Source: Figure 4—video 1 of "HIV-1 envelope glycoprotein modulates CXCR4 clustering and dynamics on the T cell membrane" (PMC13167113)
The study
The authors track single fluorescent receptor particles on living human Jurkat T cells, with or without ligand or virus-like particles, to measure how CXCR4 is arranged and moves in the plasma membrane.

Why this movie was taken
It is the unstimulated condition for a CXCR4 mutant. The cells have CD4 but lack their own CXCR4, and were transiently transfected with CXCR4 R334X, a natural mutant from patients with WHIM syndrome that lacks the last 19 C-terminal amino acids, fused to AcGFP (green). They sit on fibronectin-coated glass, with no virus-like particles; the caption also says treated with DMSO. TIRF microscopy lights only about 90 nm next to the glass, so spots are receptor particles at the attached cell surface; spot brightness is used to estimate receptors per particle. Single panel. The caption gives 10.2 frames/s for acquisition and display; the file may contain repeated frames. No clock is printed. Scale bar 3 µm.

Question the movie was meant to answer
Without stimulation, how are the mutant receptor particles distributed, how bright are they, and how do they move?

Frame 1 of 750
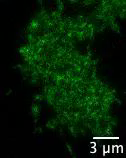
The attached membrane of a living Jurkat T cell carries mutant CXCR4 at rest, with no virus-like particles present. CXCR4 is a seven-helix chemokine receptor: CXCL12 activates Gi through it to drive migration, and HIV-1 Env uses it as a co-receptor after binding CD4. Normally, kinases phosphorylate its C-terminal tail, and β-arrestin then binds, ending signalling and promoting internalization. R334X lacks the last 19 residues of that tail, so in WHIM patients the receptor desensitizes poorly and signals too long. Earlier work also found that CXCL12 fails to gather this mutant into large nanoclusters as it does wild-type CXCR4. This movie sets the baseline for asking whether Env-bearing particles can.

R334X-AcGFP already fills the adherent surface, as crowded, mostly dim puncta over a footprint roughly 11 by 14 µm; part of a second cell lies beside it. A few brighter patches near the margin could be receptor clusters, but overlapping particles, folded membrane or closer contact with the glass would look similar. The ragged edge and faint slender extensions suggest receptor-bearing protrusions on fibronectin, while dark gaps probably mark membrane lifted beyond the evanescent field. Mobility cannot be judged from one frame.

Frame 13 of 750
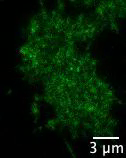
The mutant receptors are probably diffusing within a membrane that itself holds still. In about 0.8 s (a third of the file's frames are repeats), the fine pattern of R334X puncta is redrawn almost completely, its correlation in the cell's interior falling to about 0.2, while the cell's footprint, its dark gaps and its slender protrusions stay in place, so the cell is neither spreading nor retracting. In other work, wild-type CXCR4 on resting T cells of this line diffuses with a median near 0.017 µm²/s [PMC12532918], which would carry a particle only about 0.2 µm in this time and, by estimate, scramble about half of such a pattern. Faster particles, AcGFP blinking and noise probably account for the rest, and no single particle can be followed confidently here.

The receptor-rich patches at the margin persist through this turnover, and another, inside the lower part of the cell, flickers but stays put. They are therefore more than chance overlaps of passing particles: slower clusters, membrane folds or sites of close adhesion could each explain them.

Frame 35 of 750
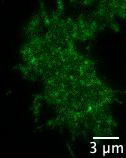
At rest, the mutant receptors keep rearranging within a stable contact area, and a few places hold receptor signal for longer than the rest. Over about 1.4 s more, the isolated bright puncta in the cell's centre are lost between samples and cannot be matched to later ones, so diffusion and AcGFP blinking remain equally possible. The spot in the lower part of the cell, by contrast, flickers at nearly the same position and has now lasted about 2 s. That fits a confined receptor cluster, or a small membrane fold moving within the evanescent field; its brightness alone cannot give a receptor number.

The large patch on the left margin also endures, but the one above it fades and spreads out, so my earlier note was too broad in treating the marginal patches as lasting. A protrusion at the cell's upper edge brightens over the last half second or so, probably because it settles closer to the glass or gains receptors. With the footprint otherwise unchanged, these are local membrane or receptor adjustments rather than cell spreading.

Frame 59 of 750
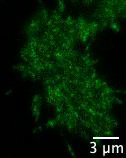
The mutant receptors keep exchanging positions at rest, and even their brighter accumulations now prove short-lived. The bright spot in the lower part of the cell is lost within about 0.3 s and stays indistinct for most of the next second. A dimmer, elongated punctum lies about 0.3 µm from its old position at the end, but whether it is the same particle is unknown. This weakens my reading of a stably confined cluster; diffusion, bleaching, internalization or membrane lifting could each remove the signal.

The left-margin patch also loses its bright core and becomes more even, so I overstated its endurance. Meanwhile, signal rises in the upper right lobe and beside the lower left gap, mostly in the last 0.6 s or so. That is too broad for single particles, and probably reflects small undulations bringing membrane closer to the glass, although local receptor gathering would look the same. The overall footprint and slender protrusions hold, so the cell remains attached without net spreading.

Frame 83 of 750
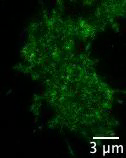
The resting cell seems to have places where R334X signal returns after fading, so the membrane is not a uniform field of diffusing receptors. Two patches in the upper interior show this over about 1.6 s. One is present at the start, is lost within about 0.7 s, and reappears at nearly the same position at the end. The other, nearer the upper dark gap, appears early, becomes hard to detect, then returns and ends roughly half a micrometre lower, although its identity across the fade is unproven. Each is wider than a single particle should look, so local membrane moving in and out of the evanescent field, or vesicles beneath it, is at least as likely as receptor clustering.

The upper right lobe stays bright, whereas the rise beside the lower left gap mostly subsides, so that part of my last note described only a brief fluctuation. The fine puncta keep turning over and the footprint is essentially unchanged.

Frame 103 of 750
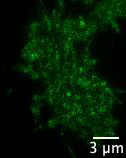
The receptor-rich places in this resting cell mostly disperse, leaving R334X more evenly spread over a contact area that keeps its shape. Both upper interior patches lose most of their contrast within about 0.2 s and do not return as compact patches over the next 1.1 s, with only faint, broad signal left beside the upper dark gap. This weakens my suggestion that they mark sites of recurring signal. Loss that fast fits membrane or a vesicle leaving the evanescent field better than slow unbinding of a receptor cluster.

The upper right lobe dims after a brief bright spot beside the gap, but a compact spot at its upper edge fades for about half a second and is back at almost the same place at the end, so recurrence there remains possible. A bright, isolated punctum, not distinct about 0.3 s earlier, also appears in the lower centre. It could be a multi-receptor particle, a vesicle arriving at the membrane or AcGFP recovering from a dark state; video compression also alters spot contrast, so one sighting cannot give a receptor number.

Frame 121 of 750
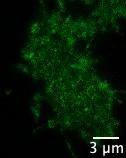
The mutant receptors at rest keep forming local accumulations that last from under a third of a second to about a second, while the cell's attachment stays the same. The bright punctum in the lower centre is gone within about 0.3 s and does not return at that spot in later samples, which fits AcGFP blinking or bleaching, or a particle or vesicle leaving the evanescent field. The compact spot at the edge of the upper right lobe lasts a little under a second, then loses its contrast.

New signal replaces it elsewhere. A patch about 1 µm wide builds at the right margin over the last 0.6 s or so, and a broader one, with an extension toward the cell's interior, builds below the upper dark gap over about a second, most steeply in the last 0.3 s. At the slow diffusion assumed earlier, receptors could hardly gather over such a width so fast, so membrane settling toward the glass is more likely than clustering. The left-margin area dims and re-brightens near the same position, so recurrence there remains plausible.

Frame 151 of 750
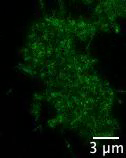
The mutant receptors at rest show recurring, short-lived accumulations rather than one growing cluster. The broad patch below the upper dark gap loses most of its contrast within about half a second, and the right-margin patch fades over about a second. Such quick loss fits membrane that touched down briefly better than lasting receptor assembly, although a weaker signal returns below the gap about a second in.

Two regions support recurrence. The left-margin area dims, re-brightens for about half a second, then ends as looser signal slightly farther inside the cell. In the upper right lobe, a compact spot appears where the earlier one lay, to within about 0.2 µm, then broadens toward the gap, fades and partly returns at the same place. Anchored membrane folds, repeated close contact or receptor confinement could each explain this; whether the same receptors return is unknown.

In the last second or so, R334X signal strengthens along the lower rim of the lower left gap, which stays open, probably through local membrane settling. The overall attachment holds.

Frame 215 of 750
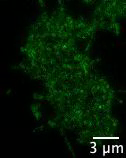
The resting cell again gathers R334X signal for a second or two at a time, without building a lasting cluster. Over about four seconds, one patch in the lower interior appears, strengthens within half a second, and is gone about 1.5 s later. Below the upper dark gap, where earlier patches came and went, signal returns as a compact patch and then stretches into a streak over the last 0.8 s or so. That recurrence and elongated shape favour a membrane ridge or fold repeatedly nearing the glass, although receptors confined along the cortex could look similar. A bright punctum near the right margin at the end is too brief a sighting to track or count.

The bright lower rim of the lower left gap mostly fades within about two seconds, so that settling was temporary. The contact beyond the gap brightens relative to the cell about a second in and persists as an island, probably a separately anchored bit of membrane, while the rest of the footprint holds.

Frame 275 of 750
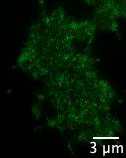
The resting cell slightly extends its contact at the left margin, where R334X signal now reaches roughly 0.5 µm farther out than four seconds ago. Faint membrane already lay there beside a slender protrusion. It brightens from about 1.5 s into the interval and stays bright, with a small dark gap opening just inside it. This probably reflects membrane pressing down around a pre-existing extension, perhaps with some actin-driven protrusion, carrying receptors along; local receptor enrichment could add to it. My earlier view of a fixed footprint needs this exception.

Elsewhere the receptors still show no lasting assembly. The streak below the upper dark gap is gone within a second, and a compact patch returns there within about another second and fades, supporting recurrent membrane contact at that place. The right-margin punctum is not seen again as such, but broader patches brighten along that margin in the second half. The island beyond the lower left gap fluctuates without a clear trend, so its attachment holds.

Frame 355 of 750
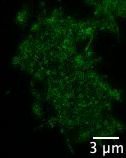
The resting cell is now remodelling its edge more clearly, and R334X appears wherever new membrane meets the glass. Over about five seconds, the left lobe advances roughly another 0.5 µm; its bright rim evens out and the small gap inside it fills in, consistent with membrane pressing flat, perhaps pushed by actin. In the last 0.8 s, a receptor-bearing patch about 1 µm wide appears outside the upper left margin, with a smaller one between it and the cell. Signal so sudden and separate probably means overhanging membrane touching down, rather than receptors diffusing there.

A pointed extension also forms at the right margin. In the last 2 s a faint strand comes to link the left lobe with the island, about 1.4 µm outside the old margin, so it encloses a new dark gap where the membrane still lies off the glass.

Inside the cell, a bright punctum beside the upper gap dims and then recovers near the same spot by the end. A compact patch below that gap also returns at the end, again supporting recurrent contact over lasting receptor assembly.

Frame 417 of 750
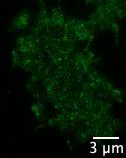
The resting cell now holds one of its new contacts and spreads toward it. The R334X-bearing patch outside the upper left margin persists through all four seconds and broadens to about 1.5 µm, mostly in the first 1.5 s, so it is an attached piece of membrane rather than a passing vesicle. The smaller patch that lay between it and the cell comes and goes and is absent at the end, so any membrane joining them probably arches above the evanescent field.

The left lobe also extends, with its upper flank advancing roughly 1.3 µm toward the outlying patch from about the first second on, so this is real growth of the contact, perhaps actin-driven, rather than a fluctuation. The island fades early, then brightens above its earlier level about 2.5 s in, fitting reversible contact. A slender extension at the upper edge strengthens, and the neighbouring cell's side protrusion brightens and reaches roughly 0.8 µm farther.

Inside the cell, the patch below the upper gap disperses, returns after about 2.5 s and ends elongated, again favouring a recurrent membrane fold. No interior accumulation becomes a lasting cluster.

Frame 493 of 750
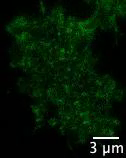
The resting cell is joining its outlying contact to the main footprint, carrying R334X along as more membrane meets the glass. Over about 5 s, the patch outside the upper left margin spreads roughly another 0.8 µm outward, and from the middle of the interval receptor signal fills much of the space between it and the cell until the bridge is as bright as the interior. This supports my suggestion that raised membrane already connected them; it probably settled down, perhaps helped by actin-driven spreading. The dark gap enclosed by the strand above the island fills in the same way by about 2 s.

The upper right lobe also brightens and broadens over the second half, even though AcGFP elsewhere is bleaching. It lies against the neighbouring cell, to which dim signal has bridged it since the start; touching or overlapping membranes cannot be told from real fusion. The outer left lobe dims from about 1.5 s, probably by partial lifting, so its advance was not firmly held.

Inside the cell, the elongated patch below the upper gap disperses, returns for about a second and disperses again, while new compact patches appear in the lower interior at the end.

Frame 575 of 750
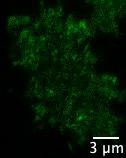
The resting cell now holds R334X at two places for seconds, while its edge contacts shift. In the upper right lobe, a patch about 1 µm across stays at 2.5 to 3.5 times the interior level through all five seconds, its peak fixed to within about 0.2 µm, and it brightens while AcGFP elsewhere bleaches. That is longer than any earlier accumulation and lies where brief spots recurred before, so an anchored fold or lasting close contact is likely, with receptor confinement deserving real consideration. In the lower interior, another spot builds from about 2 s and lasts to the end.

A narrow dark gap opens from about 3 s between the outlying upper left contact and the main footprint, but their inner ends stay joined, so only part of the membrane between them has lifted. Dim signal along the left margin above the island withdraws by just under 1 µm within the first second, whereas the lower left gap largely fills by about 3 s. The base of the protrusions at the upper edge starts to brighten in the last 2 s, probably as membrane settles there. Dim signal still bridges the lobe to the neighbouring cell.

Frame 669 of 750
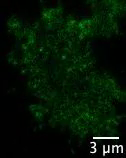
The resting cell keeps its R334X-rich upper right lobe while it loosens some contacts and remakes others over about six seconds. The lobe's accumulation dims somewhat in the first 3 s but stays above twice the interior level at the same place and partly recovers. This keeps an anchored fold or lasting close contact likely, and receptor confinement possible. The lower interior spot fades within about a second, then returns more weakly near the same place for about 1.5 s, fitting recurrent contact. Two isolated puncta in the upper interior appear only at the end, too late to track or count.

At the edge, the outlying upper left band shrinks within about 3 s to a compact patch, so part of it probably lifted, though dim signal still joins it to the cell. Along the left margin, membrane that had dimmed brightens again from about 2 s and reaches slightly farther out, with a dark gap behind it, so that lifting was partly reversible. The base of the protrusions at the upper edge grows brighter still, despite bleaching, probably through closer contact with the glass. The bridge to the neighbouring cell brightens briefly near 5 s, fitting contact or overlap rather than fusion. The island persists.

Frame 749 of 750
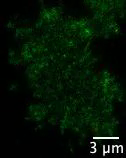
The resting cell ends the movie still attached and exchanging contacts at its edge. R334X has formed no growing cluster in the central interior, but it stays enriched in the upper right lobe. The two isolated puncta in the upper interior are lost or much dimmer within about a second. A small punctum lies near one of their positions at the end, but it could be a different particle or AcGFP recovering from a dark state.

The upper right lobe has now held its accumulation for about 20 s. It brightens over the first 2 s, weakens by about 3.5 s, then returns and ends compact, about 0.8 µm closer to the edge. An anchored fold is probable, though receptor confinement remains possible. The thin strand just below it, which has bounded the upper gap since early in the movie, may be a membrane ridge or slender protrusion.

The outlying upper left contact loses its bridge to the cell by about 2.5 s and remains as a small separate spot, probably through lifting, while a streak strengthens along the right margin late on. The upper edge, left-margin contact and island persist. Across about 49 s, then, the unstimulated mutant appears mostly as a changing, dim population; receptor number and diffusion rates need particle tracking.

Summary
CXCR4 R334X, a receptor lacking the last part of the tail that normally allows phosphorylation and β-arrestin to end signalling, occupies the attached membrane of an unstimulated Jurkat cell as crowded, mostly dim puncta. The fine pattern is redrawn within about a second, probably by diffusion plus AcGFP blinking and noise. Most brighter accumulations last from under a third of a second to a few seconds. The exception is a patch about 1 µm across in the upper right lobe, which flickers at one place in the first 13 s and then stays enriched there from about 28 s to the end, roughly 20 s. Many patches are too broad and too sudden for receptors to gather by diffusion, so membrane nearing the glass is likelier.

The contact area is nearly fixed until about 15 s. The left margin then extends, a separate contact appears outside the upper left margin at about 22.5 s, and the area grows by about 15% between 20 and 29 s. The outlying contact joins the cell by about 30 s, shrinks from about 38 s and is separate again only in the last 3 s. Signal in the centre falls by more than half, probably largely from bleaching. Times assume 500 images acquired at 10.2 per second; the file's 750 frames include repeats, so the movie covers about 49 s.

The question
The movie answers this partly. Distribution is clearest: without stimulation, R334X is spread across the contact as dim puncta with uneven patches; no cluster grows in the central interior (frames 1, 83, 215, 417, 749), but the upper right lobe is a lasting rich spot (frames 513, 575, 669, 749). Brightness is answered only qualitatively: most puncta are dim and few stand out, but crowding, bleaching, compression, distance from the glass and the lack of a monomer reference prevent counting receptors per particle. Rapid redrawing between frames 1 and 13 fits mobile receptors, but I could not follow single particles, so diffusion rates and the immobile fraction remain unknown. The paper's movie of resting wild-type CXCR4 looks alike: its fine pattern turns over about as fast and it too holds a bright marginal patch for about 20 s. One cell of each cannot establish whether the receptors differ.

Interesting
1. Patches recur below the upper gap (frames 121, 215, 355), and the upper right lobe holds one for about 20 s at a place where brief spots had recurred earlier. Anchored folds or microvilli near the glass seem likely, receptor confinement less so. Moderately sure. Test: co-image a membrane dye and use variable-angle TIRF; a fold should brighten both signals.

2. By frame 749 the margins outshine the centre, reversing the start (margin-to-centre ratio about 0.9, then 1.25). The resting wild-type movie shows a similar change (0.95 to 1.2), so it is not special to the mutant. Unbleached receptors may arrive from membrane above the evanescent field, or the centre may lift or internalize receptors. Some margins brighten outright despite bleaching, which favours closer contact there. Sure of the pattern, unsure of the cause. Test: bleach the contact and map recovery from the edge, with a membrane dye to detect lifting.

3. A small receptor-bearing spot lies on the glass about 2–3 µm beyond the island, stationary to about 0.2 µm for the first 30 s while it fades; a brighter spot about 0.5 µm away in the last 4 s may be another. It could be a protrusion tip arching from the cell or a shed membrane fragment. Sure it persists, unsure of its origin. Test: membrane dye with confocal stacks to find a connection.

